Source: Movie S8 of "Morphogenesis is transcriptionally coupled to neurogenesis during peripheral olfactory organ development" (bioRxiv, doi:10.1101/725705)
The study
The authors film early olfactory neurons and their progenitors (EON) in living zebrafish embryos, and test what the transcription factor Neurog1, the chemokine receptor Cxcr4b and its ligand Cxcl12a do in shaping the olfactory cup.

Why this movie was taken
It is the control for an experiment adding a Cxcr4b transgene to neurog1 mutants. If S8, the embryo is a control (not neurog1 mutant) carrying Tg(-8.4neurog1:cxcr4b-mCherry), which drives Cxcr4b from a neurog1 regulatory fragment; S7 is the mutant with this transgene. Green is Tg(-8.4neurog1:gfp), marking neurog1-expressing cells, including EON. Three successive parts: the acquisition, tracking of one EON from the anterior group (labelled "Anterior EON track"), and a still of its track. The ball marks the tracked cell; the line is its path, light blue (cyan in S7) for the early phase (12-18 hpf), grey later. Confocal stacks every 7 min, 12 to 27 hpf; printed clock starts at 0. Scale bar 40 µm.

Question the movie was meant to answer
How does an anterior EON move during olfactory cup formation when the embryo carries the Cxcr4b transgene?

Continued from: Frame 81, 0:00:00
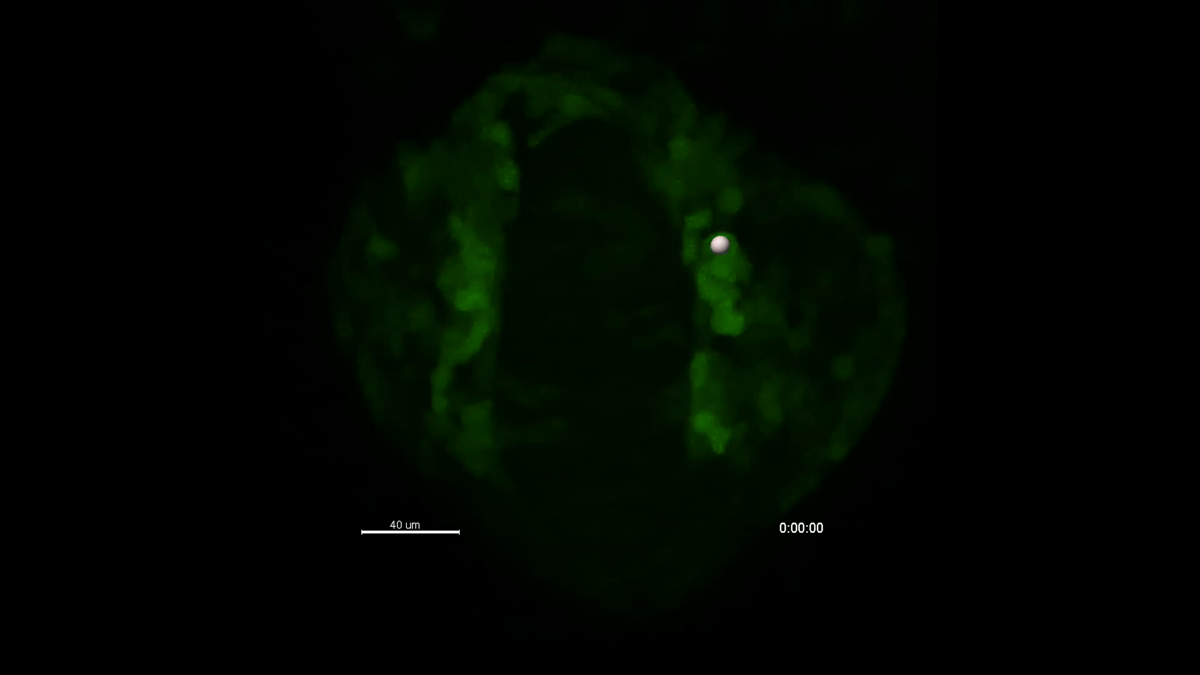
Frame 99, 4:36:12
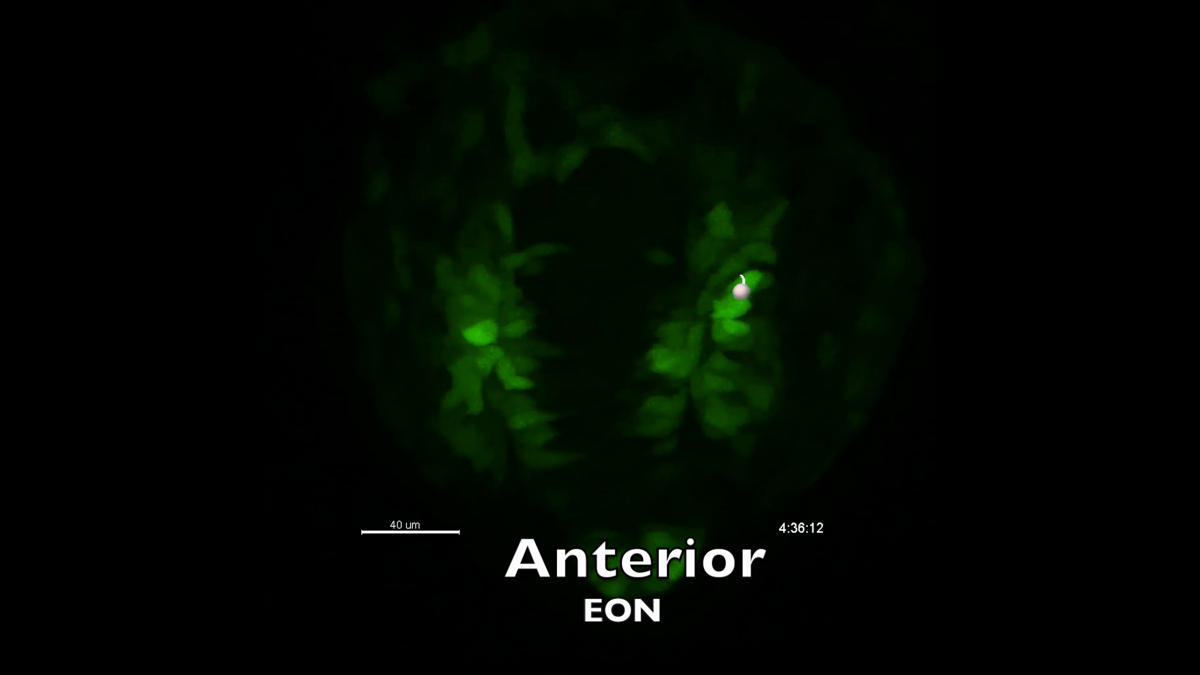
The anterior EON joins the posterior convergence. By 16.6 hpf it has moved about 19 µm posteriorly and 9 µm laterally, roughly halfway to its organ's eventual centre. It first slips about 5 µm anteriorly, but the posterior cluster of the same band and the nearby brain shift likewise, so that step is probably tissue or embryo drift. It regains this distance by about 1:30 and is only about 5 µm posterior of its start at 3 h; the next 90 minutes then bring roughly 14 µm, about 9 µm/h.

During that run the posterior end of its field stays nearly still and bright EON just ahead move only a few micrometres, so the cell is catching up with its neighbours. This favours active, directed migration over whole-head drift, though graded tissue compression remains possible. In other embryos, blocking and ablation experiments indicate that convergence along the brain is active [PMC5561127].

The lateral component builds from about 1 h, while the cell is still converging. Its cause is not visible: growth of the brain is one possibility, but in the same work sideways movement was mainly passive, probably squeezed out by converging neighbours.

The behaviour fits normal anterior EON convergence with the receptor transgene, but without the mutant comparison Cxcr4b's role stays untested.

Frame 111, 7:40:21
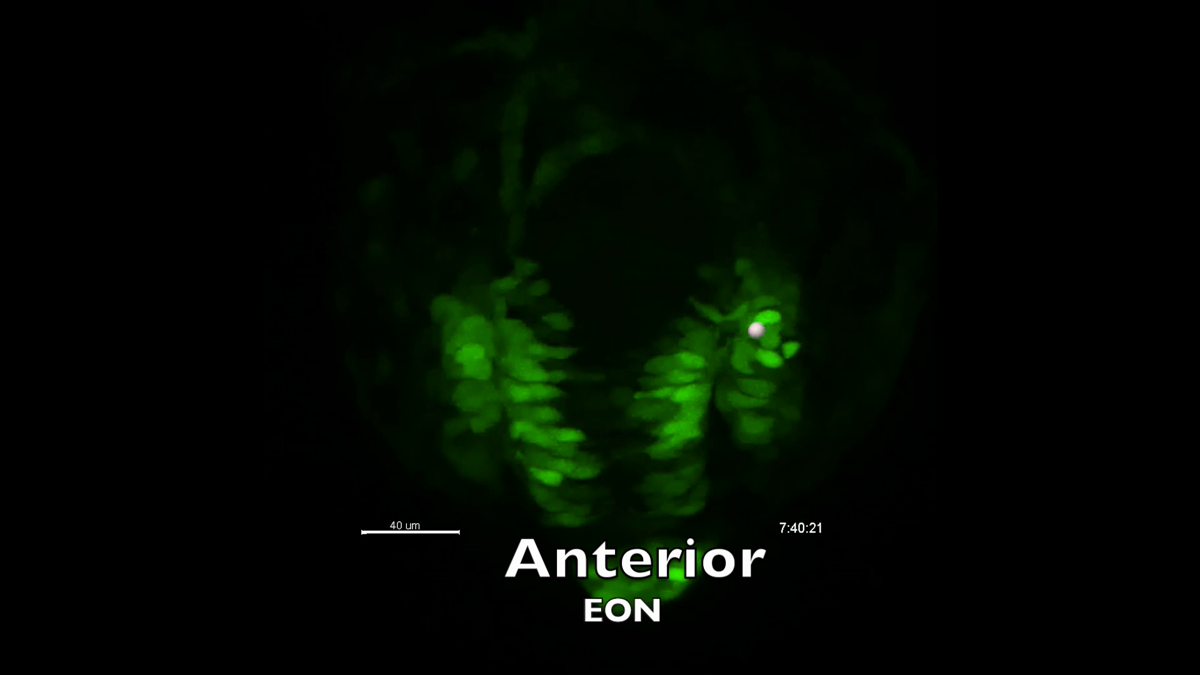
The tracked anterior EON keeps converging into the olfactory organ, but in steps. From 4:36 to 7:40 it covers about 16 µm posteriorly and 6 µm laterally. First comes a mainly lateral shift of about 4 µm, then slow posterior travel until about 6:08. A faster run follows, covering roughly 9 µm in the next hour and peaking at about 11 µm/h, while the cell drifts back medially by about 3 µm; it then slows to about 4 µm/h by 7:40.

The posterior end of the organ shifts no more than about 5 µm, so most of the posterior movement is genuine approach. GFP-positive cells farther anterior travel about 20 µm the same way and so stay close behind it; this looks like a stream of cells moving together, which either active migration or tissue compression could produce. The run shows that this cell's convergence continues past 18 hpf.

The cell passes from the edge of the bright cluster into its midst as the neighbouring wedges separate around it, probably an early epithelial, rosette-like arrangement. Its slowing may reflect integration there. Medially, presumed telencephalic cells brighten and multiply beyond a persistent dark boundary, consistent with continuing neurogenesis. Cxcr4b's role remains untested.

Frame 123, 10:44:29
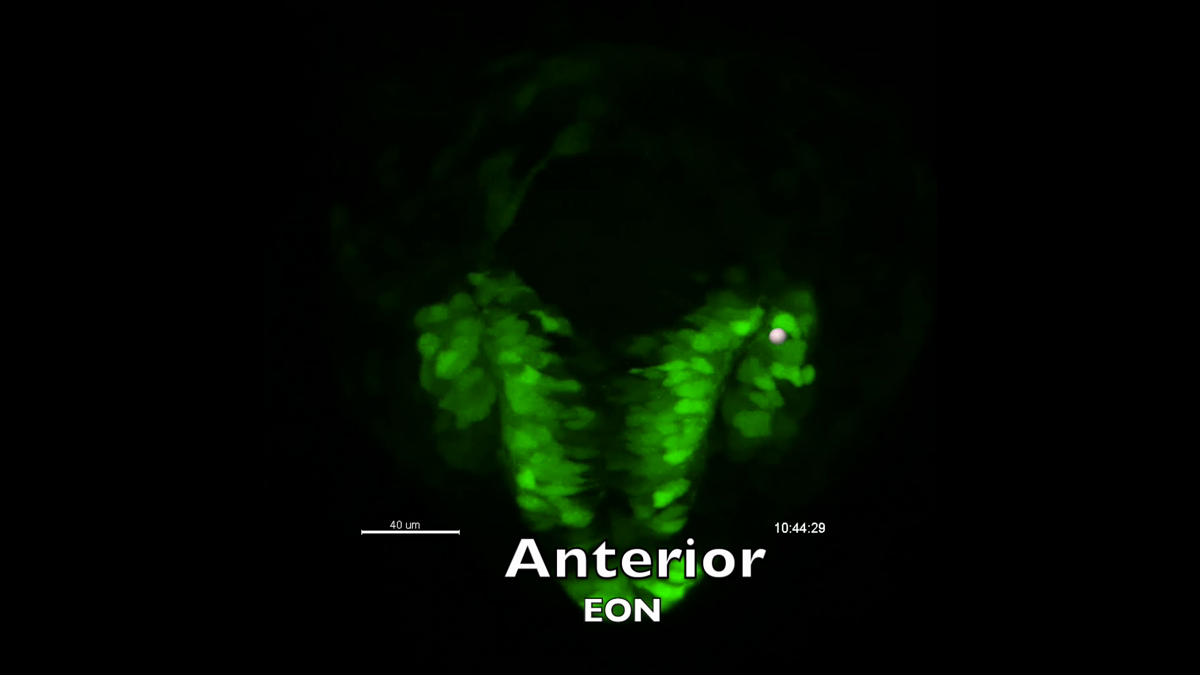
The tracked anterior EON has essentially finished its posterior convergence and now moves sideways. It makes one last posterior step of about 2 µm by 8:11, then gains almost nothing in that direction. From about 8:41 it shifts laterally, covering about 7 µm by 10:44, with roughly half of that in the first 30 minutes.

Part of this movement is shared. The bright EON beside it and the small round lateral cell move outward only about 4 µm, and the opposite organ about 5 µm. The brain boundary right beside the tracked cell moves outward by about 7 µm at its anterior end, where a presumed telencephalic cell brightens and the group fills outward. The tracked cell therefore keeps pace with the boundary and closes on its more lateral neighbours. A local push from the brain would fit, but squeezing by converging EON, as inferred from ablations in other embryos [PMC5561127], or weak active migration could do the same. No force is reported here.

The deceleration along the brain supports integration of the tracked cell among its neighbours.

Bright specks appear near the midline around 9:12, just before the GFP-positive ring, which strengthens the cell-debris reading. Cxcr4b's contribution remains untested.

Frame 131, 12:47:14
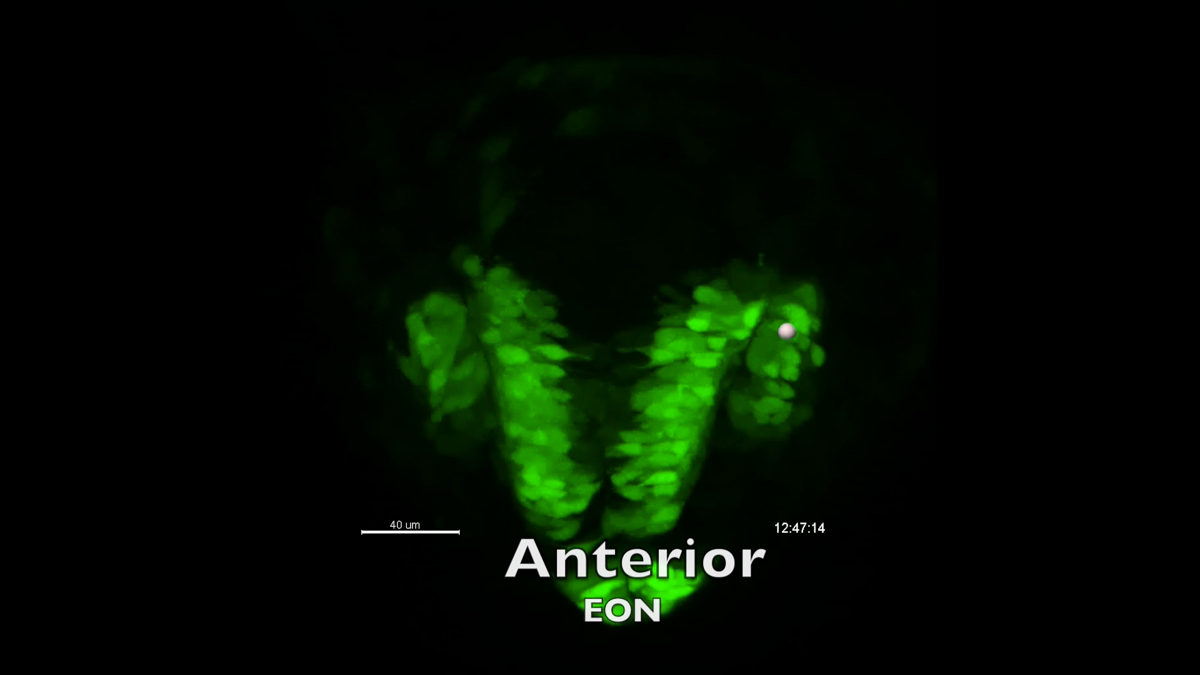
The tracked anterior EON has stopped converging and now behaves as a resident of its organ. It stays almost stationary until about 12:16, then steps roughly 4 µm laterally in the last half hour, with no further posterior gain. Its 2 µm anterior shift is similar to that of the organ's posterior edge, so it is probably drift.

The adjacent brain boundary moves out only 1–2 µm, so local rearrangement probably adds to any passive push. Around the tracked cell, EON do change places: the small round lateral cell, if the same one, moves about 7 µm anteriorly, and a smooth, dimmer area emerges between the tracked cell and the brain. This fits ongoing epithelial ordering, although no cup opening is resolved.

Just anterior to the tracked cell, a small branched GFP-positive tip appears in the cleft between organ and brain at about 11:15. If it is one object, it travels some 17 µm anteriorly by 12:47, most of it between 11:46 and 12:16. Its shape and speed suggest a growth cone, which could belong to an olfactory or a forebrain neuron.

The presumed telencephalic ranks keep filling. At 12:16, facing cells on both sides extend fine processes toward the midline, either apical attachments or early axons. A debris-like ring again moves laterally. Cxcr4b's role remains untested.

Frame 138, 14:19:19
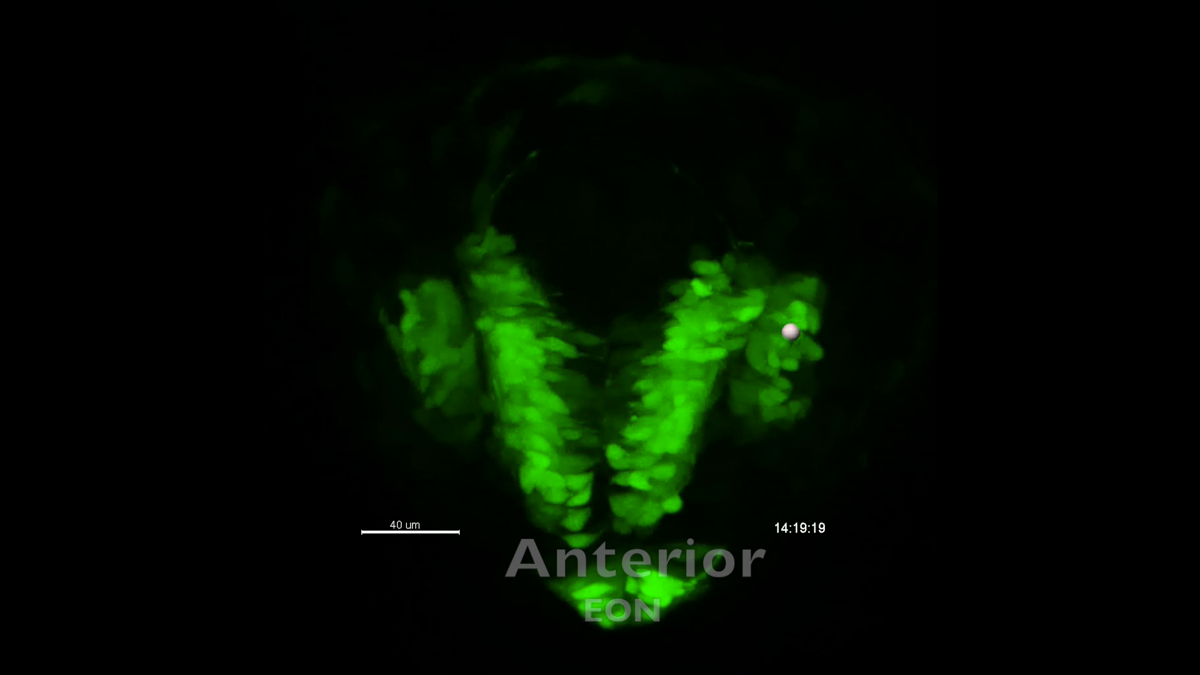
The tracked anterior EON is now settled in its organ, shifting only 1–2 µm while neighbouring EON change shape and contact. With the transgene presumably present, an anterior EON therefore moves posteriorly in steps, slows and stays put, a plausible control pattern. No cup opening is resolved.

The active process is now axon outgrowth. On the tracked side, the bright tip just anterior to the organ-brain boundary stays near it, while a second, thin fibre emerges medial to it by 13:18 and its tip advances about 20 µm, then about 15 µm, in successive half hours toward the midline. The opposite fibre starts later, covering roughly 25 µm between 13:48 and 14:19. The paired tips remain over 50 µm apart. The arching fibres could be commissural pioneers; the stationary tip beside the boundary keeps olfactory axons possible.

The presumed telencephalic groups extend 10 µm or more anteriorly, and rounded cells appear near the posterior midline, consistent with continuing neurogenesis, though no division is resolved.

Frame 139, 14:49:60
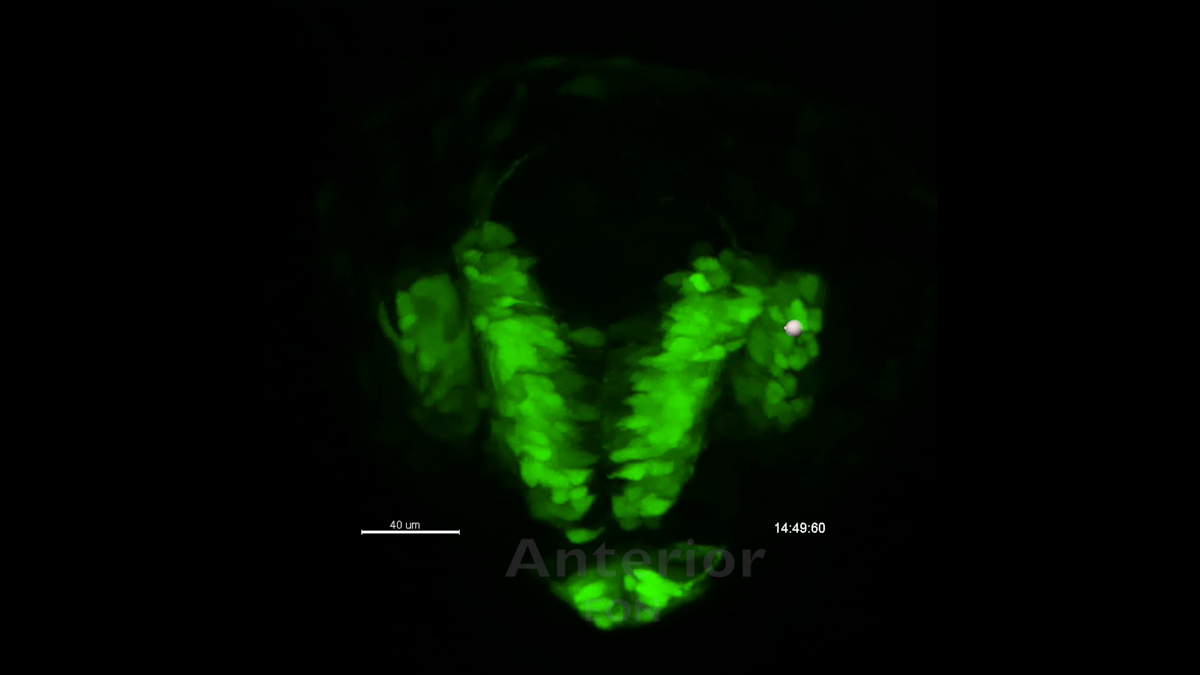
The tracked anterior EON ends the acquisition settled in its organ: it shifts about 2 µm, with no further posterior travel, while its neighbours keep rearranging. Small rounded EON beside and posterior to it separate more clearly, and in the opposite organ distinct cells line the lateral margin of a dim interior. This fits epithelial ordering, though no cup opening is resolved.

Axon outgrowth slows or pauses. The opposite fibre becomes more continuous but gains only about 3 µm. The tracked-side fibre keeps its base beside the brain, but its tip is no longer where it was, and a dim streak lies well posterior to it. The fibre has probably bent or partly withdrawn, although the streak may be another process. The fibres have not met.

In the presumed telencephalon, a dim tapered cell near the anterior midline swells into an oval. Near the posterior midline, a rounded cell is replaced by tapered profiles. Both changes fit nuclei moving within apically attached progenitors or young neurons, but no division is resolved. Cxcr4b's role still requires the mutant comparison.

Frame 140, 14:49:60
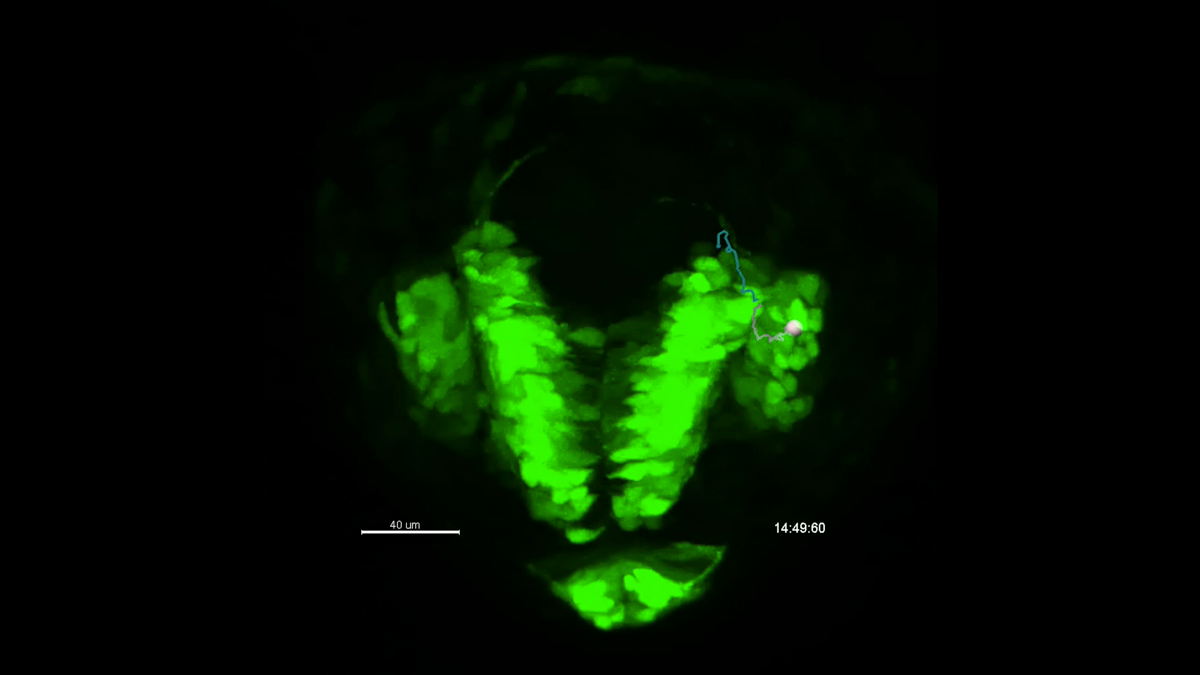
The anterior EON reached its organ by posterior convergence followed by lateral settling. No developmental time passes here: this is the endpoint with the cell's path added, and the stronger GFP is a display change, not new expression.

In the early phase (12–18 hpf), the cell slips about 5 µm anteriorly, then travels roughly 28 µm posteriorly; it also gains about 16 µm laterally, half of its lateral total. Later it makes about 15 µm of further posterior progress, then turns sharply outward and ends with small, jittery steps. Its net displacement is about 45 µm along a path of about 80 µm in projection. The long early posterior run fits directed migration. The late lateral turn is only partly shared by neighbours, so passive displacement and local rearrangement probably both contribute. Cxcr4b's role still requires the mutant.

The brighter display shows the tracked-side specks lined up in an arc mirroring the opposite fibre, so each is probably one axon or thin bundle; the tips remain about 50 µm apart. It also exposes the midline group behind the telencephalon as a bright, two-lobed mass with a thinner sheet or processes spreading anteriorly and laterally, possibly the epiphysis.

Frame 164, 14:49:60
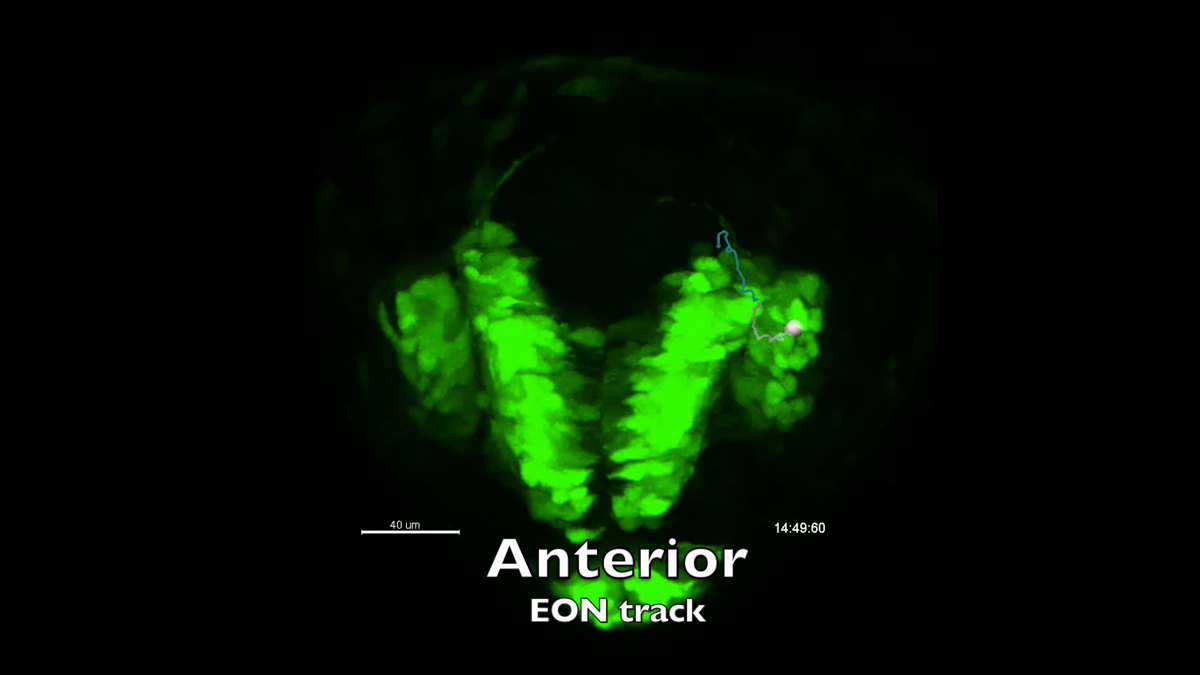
The embryo does not change here: this is the same endpoint, near 27 hpf, with the track now identified as that of an anterior EON. Every cell, fibre tip and point on the path holds its place, so this gives no new evidence of migration, epithelial ordering or axon growth.

The label confirms the cell's group, and the path shows what one anterior EON did with the transgene presumably present: it travelled mainly posteriorly, continued past 18 hpf, then turned laterally and settled in its organ. Directed migration probably dominates the early run, but tissue deformation is not excluded. One cell cannot represent the whole anterior group. Without an embryo lacking the transgene and the neurog1 mutant for comparison, this path shows neither whether added Cxcr4b alters normal movement nor whether it rescues the mutant.

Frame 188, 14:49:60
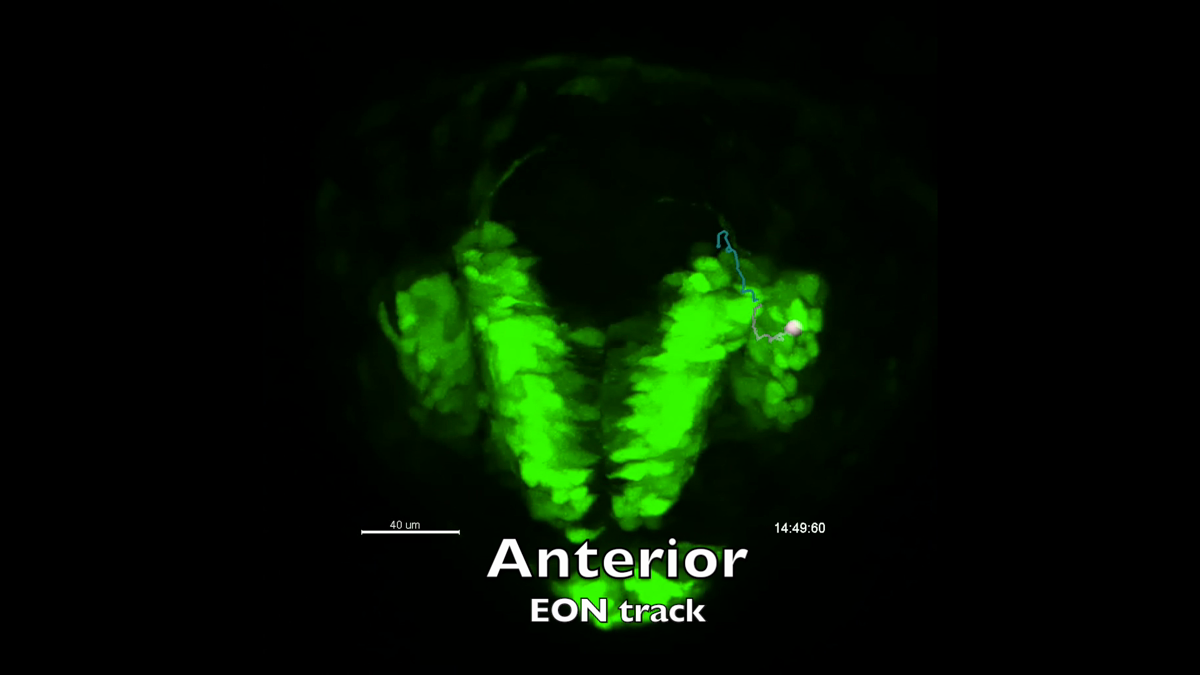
The embryo does not change here: this is still the one endpoint near 27 hpf, and every cell, fibre and point on the track holds its place. The still therefore adds nothing on migration speed, axon growth or Cxcr4b function.

It does clarify how the untracked organ is built at this stage. Its interior holds two dimmer patches, one beside the bright lateral EON and one against the brain boundary. Weakly expressing or unlabelled cells could explain both. The lateral patch has been enclosed by brighter EON since about 11:27, so it is a lasting feature and could be an early cup opening, which a single projected view cannot settle. A slender, curved GFP-positive cell or process also lies along the lateral margin, detached at its anterior end; it has been there since about 13 h and may be a flattened or late-joining EON, but its origin is unknown.

